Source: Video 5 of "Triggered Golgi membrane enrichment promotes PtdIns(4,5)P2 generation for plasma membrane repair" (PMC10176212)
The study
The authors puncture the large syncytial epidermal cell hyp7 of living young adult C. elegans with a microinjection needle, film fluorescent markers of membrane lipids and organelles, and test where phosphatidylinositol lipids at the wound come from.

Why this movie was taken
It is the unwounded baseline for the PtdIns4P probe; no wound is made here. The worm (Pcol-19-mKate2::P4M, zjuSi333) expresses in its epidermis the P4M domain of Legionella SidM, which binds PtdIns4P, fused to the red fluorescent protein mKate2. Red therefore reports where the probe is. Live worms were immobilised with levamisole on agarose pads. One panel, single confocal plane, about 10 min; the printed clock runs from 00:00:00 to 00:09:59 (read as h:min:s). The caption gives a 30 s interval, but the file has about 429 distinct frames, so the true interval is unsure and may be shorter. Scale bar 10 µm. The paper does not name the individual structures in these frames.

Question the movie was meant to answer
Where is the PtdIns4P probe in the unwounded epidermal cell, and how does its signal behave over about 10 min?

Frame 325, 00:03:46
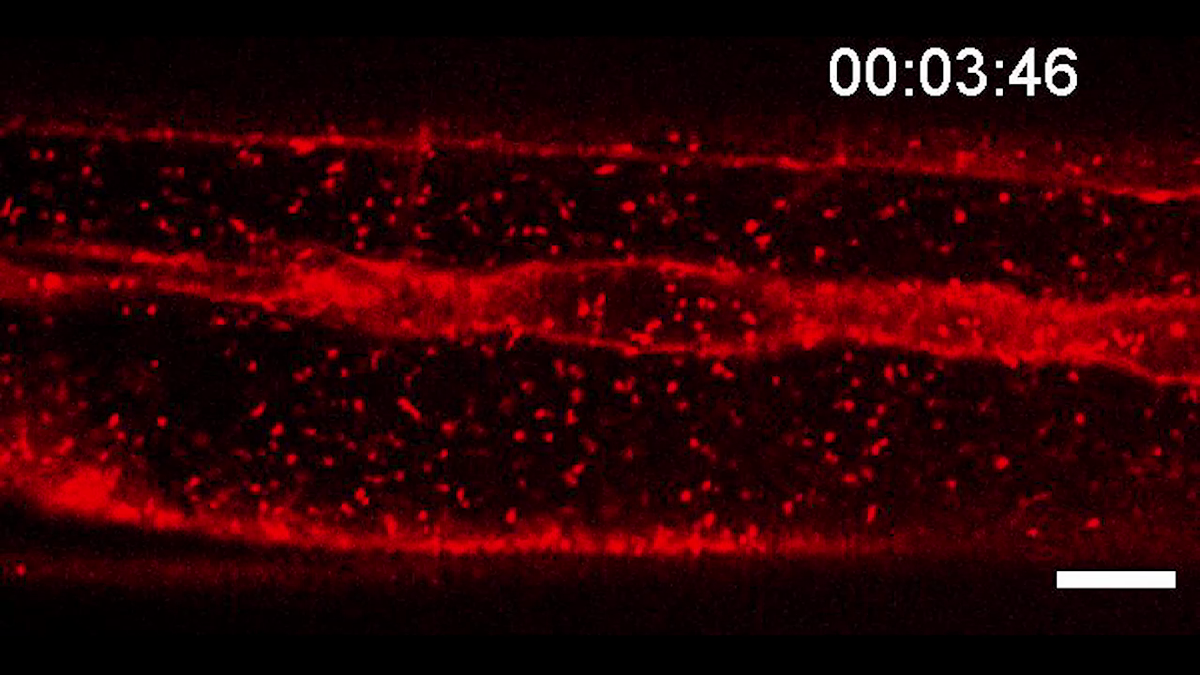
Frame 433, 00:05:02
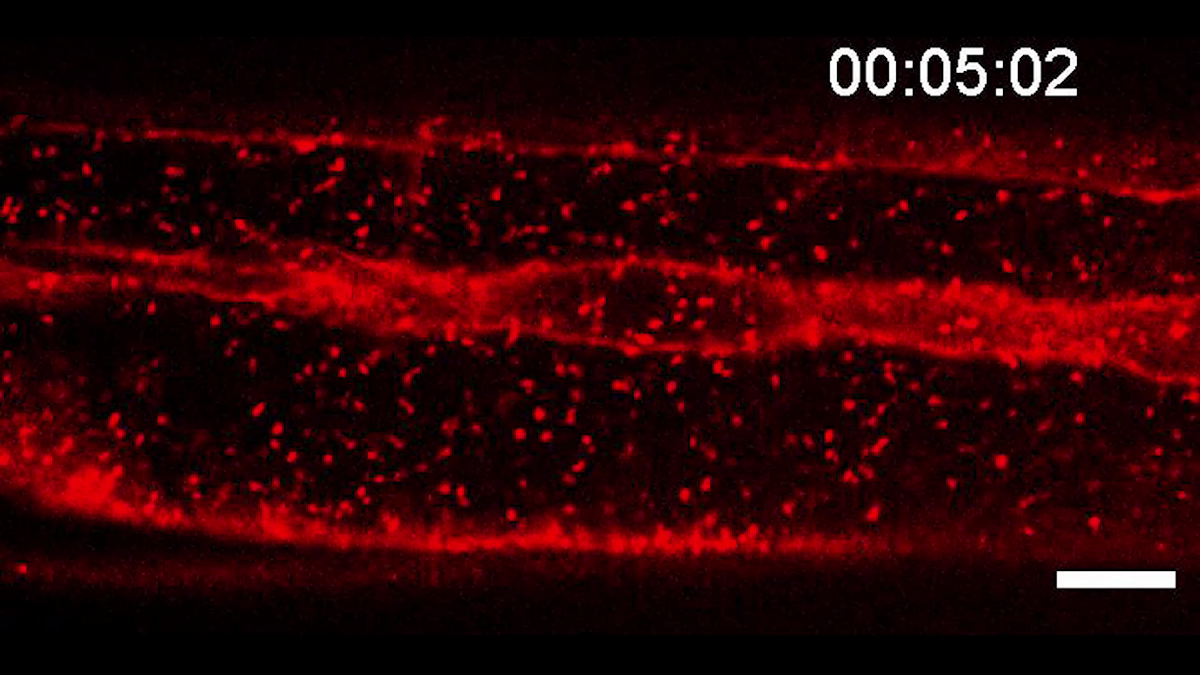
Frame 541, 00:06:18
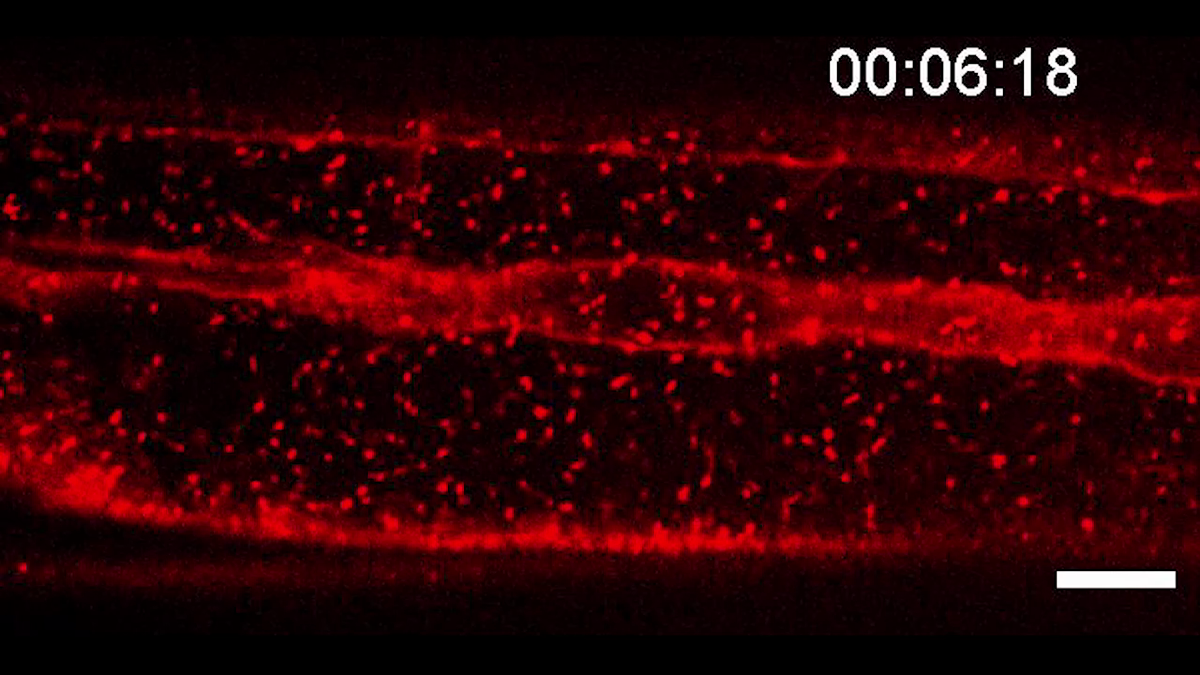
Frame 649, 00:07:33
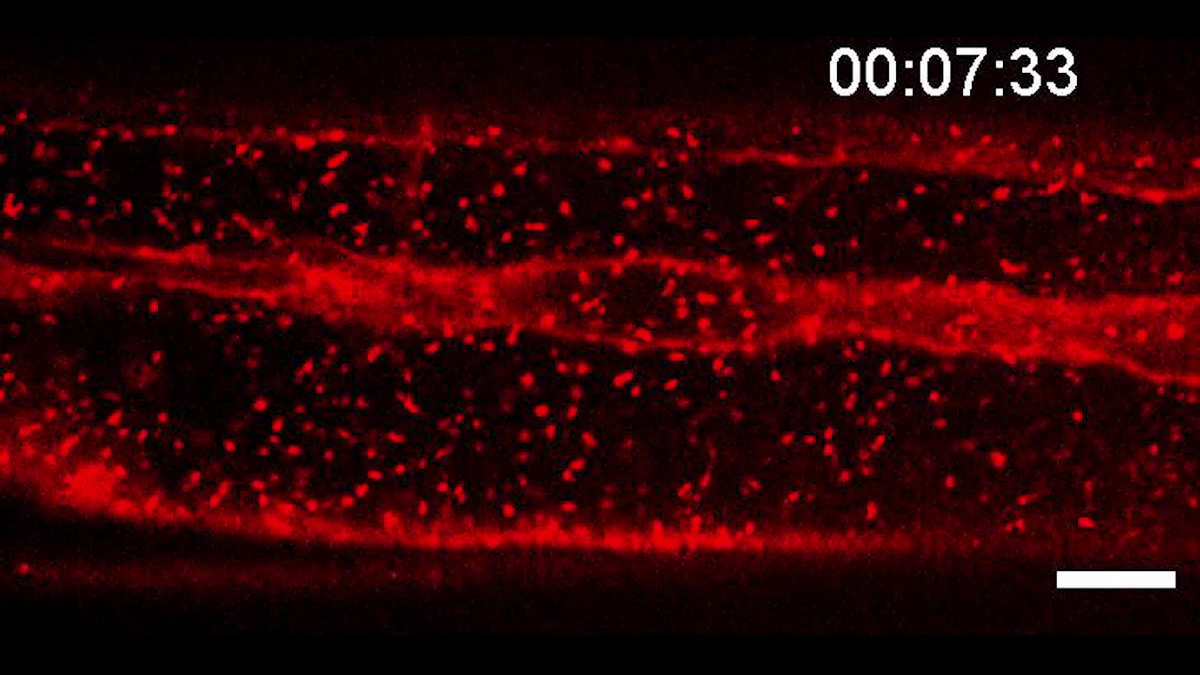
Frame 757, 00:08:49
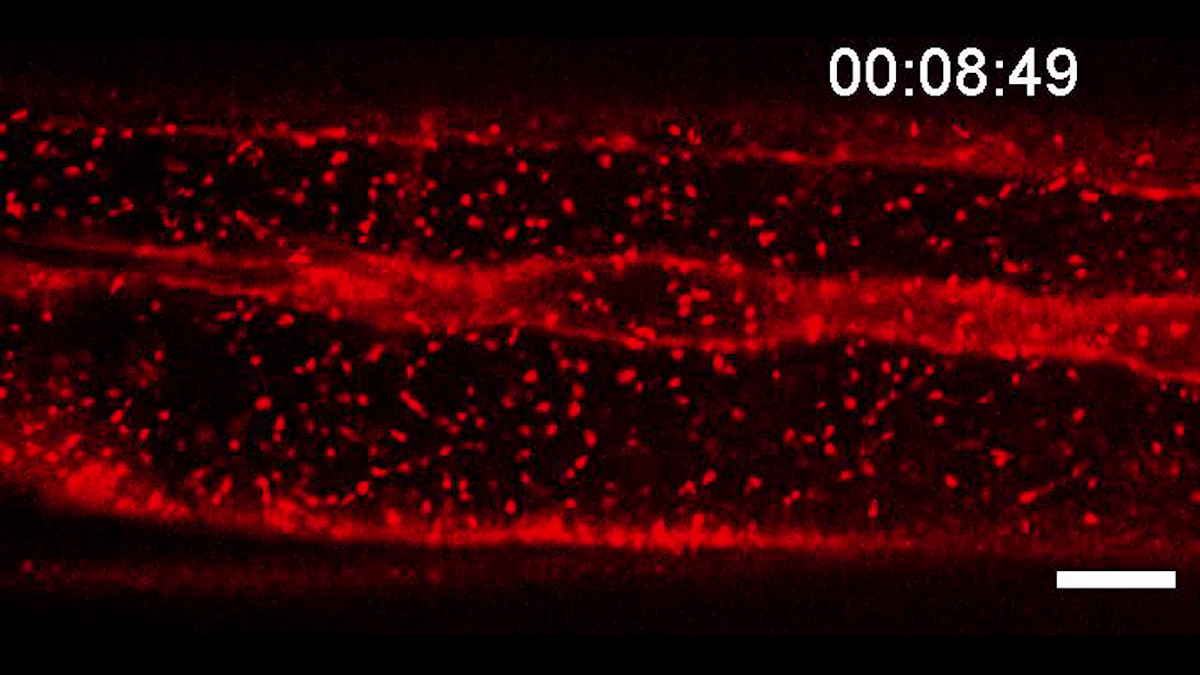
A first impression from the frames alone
P4M shifts slowly from the diffuse band signal to discrete puncta in an unwounded cell. The frames show puncta becoming denser and higher in contrast on both sides of the band, mostly after 00:03:46, while the bright band looks dimmer. The earlier notes estimate about 45% more puncta and about a quarter less band signal. Uniform bleaching would dim both, so the opposite signs need either focal drift or redistribution. Drift or tilt is the leading reading because the body edges also move relative to the puncta. However, persistent puncta far from the edges also sharpen, so real PtdIns4P gain on Golgi or endolysosomes (for example a stress response to levamisole, pressure or light) is not excluded. It matters because a slow rise at rest would set the baseline for any wound response.

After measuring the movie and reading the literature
Lipid-probe spots brighten in one unwounded skin cell
In the one unwounded worm filmed, spots marked by a probe for the membrane lipid PI4P became steadily brighter and more numerous over ten minutes (94 of 115 followed spots gained signal), but slow focus drift, which was present, cannot be ruled out as a cause.

First, what is missing. There is one unwounded P4M movie, one worm, one plane. No z-stack, inert marker or non-binding probe exists for this cell, so drift is not excluded and cause is untested.

What is seen: the resting baseline moves. Puncta on both sides of the bright lengthwise band gain signal; the sum doubles below the band and nearly triples above it, steadily from the first frame. Of 115 puncta followed from mid-movie, 94 gained integrated signal and 21 did not. The first reader's test was that refocusing sharpens while recruitment adds total signal. Total rises and profiles do not narrow, though the display ceiling contributes to their width. The darkest background falls and the field total is flat. A sharp line in the band is unchanged.

What speaks against recruitment: the body outline widens 8%, gain is larger on the left, the dimmest puncta gain most, background immediately around puncta rises slightly, and upper-field tracks were often lost (25 of 35 and 31 of 54 kept). Bodies as thick as the optical section would gain both peak and area if cut nearer their middles.

The claimed source fails. The band loses 9-16%, not a quarter, close to ordinary bleaching. It is very probably the seam, which Fig. 1A draws as another cell. A pool inside hyp7 is an inference.

Three of three wounded P4M movies show puncta rising outside the bright rim, but only Video 8 also shows diffuse red falling. In Videos 6 and 7 diffuse red rises, one Video 7 field is nearly flat in red alone, and one Video 6 box includes wound-associated material. These are wounded animals and weak support. PH::GFP falls in Videos 1 and 10.

The source calls the resting probe mainly cytosolic and the passages read do not mention a change. Figs 1F and S1C show larger far-field puncta one hour after wounding. Its measure divides by unwounded signal, so a rising baseline would matter. Resting TGN-38 overlap is about 0.3. Figs 3, 4, S2 and S3 were not opened.

The nearest outside paper opened, PMC7617826, links PtdIns4P to damaged lysosomes in cultured cells. What is left as new is a rise in one intact worm cell without deliberate damage. Recruitment is favoured over drift, about 55 to 33. Z-stacks with a non-binding P4M and inert marker, several light doses and no levamisole would decide.

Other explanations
1. Focus drift, tilt or flattening alone, about 33%. For: 8% wider outline, left-right gradient, dim puncta gaining most; slicing bodies nearer their middles raises peak and area together. Against: unchanged sharp line in the band (though at another depth it may be insensitive), no narrowing, 73 of 81 early lower-field puncta followed throughout, V8.
2. Fluorophore effect without lipid change (mKate2 photoactivation, pH, tag accumulating in lysosomes), about 9%. For: red tag; puncta mostly not TGN-38 positive. Against: band dims under the same light; not excluded for an acidic compartment.
3. Transfer from the band, about 2%. Band loss of 9-16% is close to what bleaching gives (V1 PH signal falls 9-15%), and the band is probably another cell.
4. Display scaling or splice, about 1%. Flat total, opposite signs in one image, no repeated frames.

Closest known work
PMC10176212 (source; opened): same probe and movie. Same: P4M puncta, larger in far-field after wounding. Differs: no rise at rest described in passages read.
PMC7617826 (opened, keyword passages only): nearest outside paper; PI4K2A and PtdIns4P act on damaged lysosomes within tens of minutes in mammalian cells. Differs: deliberate damage, cultured cells, known organelle. Left as new: a P4M punctum rise in an intact worm epidermal cell with no deliberate damage, seen in one worm.
PMC13582898 and PMC7339059 (search listing only, not opened): PtdIns4P on lysosomes during mitochondrial clearance; stress from worm immobilisation. Eight title-and-abstract searches found no report of this rise in worm epidermis; that is a limited search.

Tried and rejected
A sudden onset at 00:03:46: rejected, steady from frame 1. A quarter loss across the band: rejected, 9-16% by box medians, 0-15% by strip means. Pure sharpening of small points: rejected, profiles do not narrow. Seeding bias: three seedings agree. Sideways jump near 00:02:31 and motion blip near 00:09:25 as cause: rejected. Not separable: enlargement from brightening near the display ceiling; drift through thick bodies from recruitment. PH::GFP in V1 falls, but it is another worm, probe and fluorophore, so not a focus control.

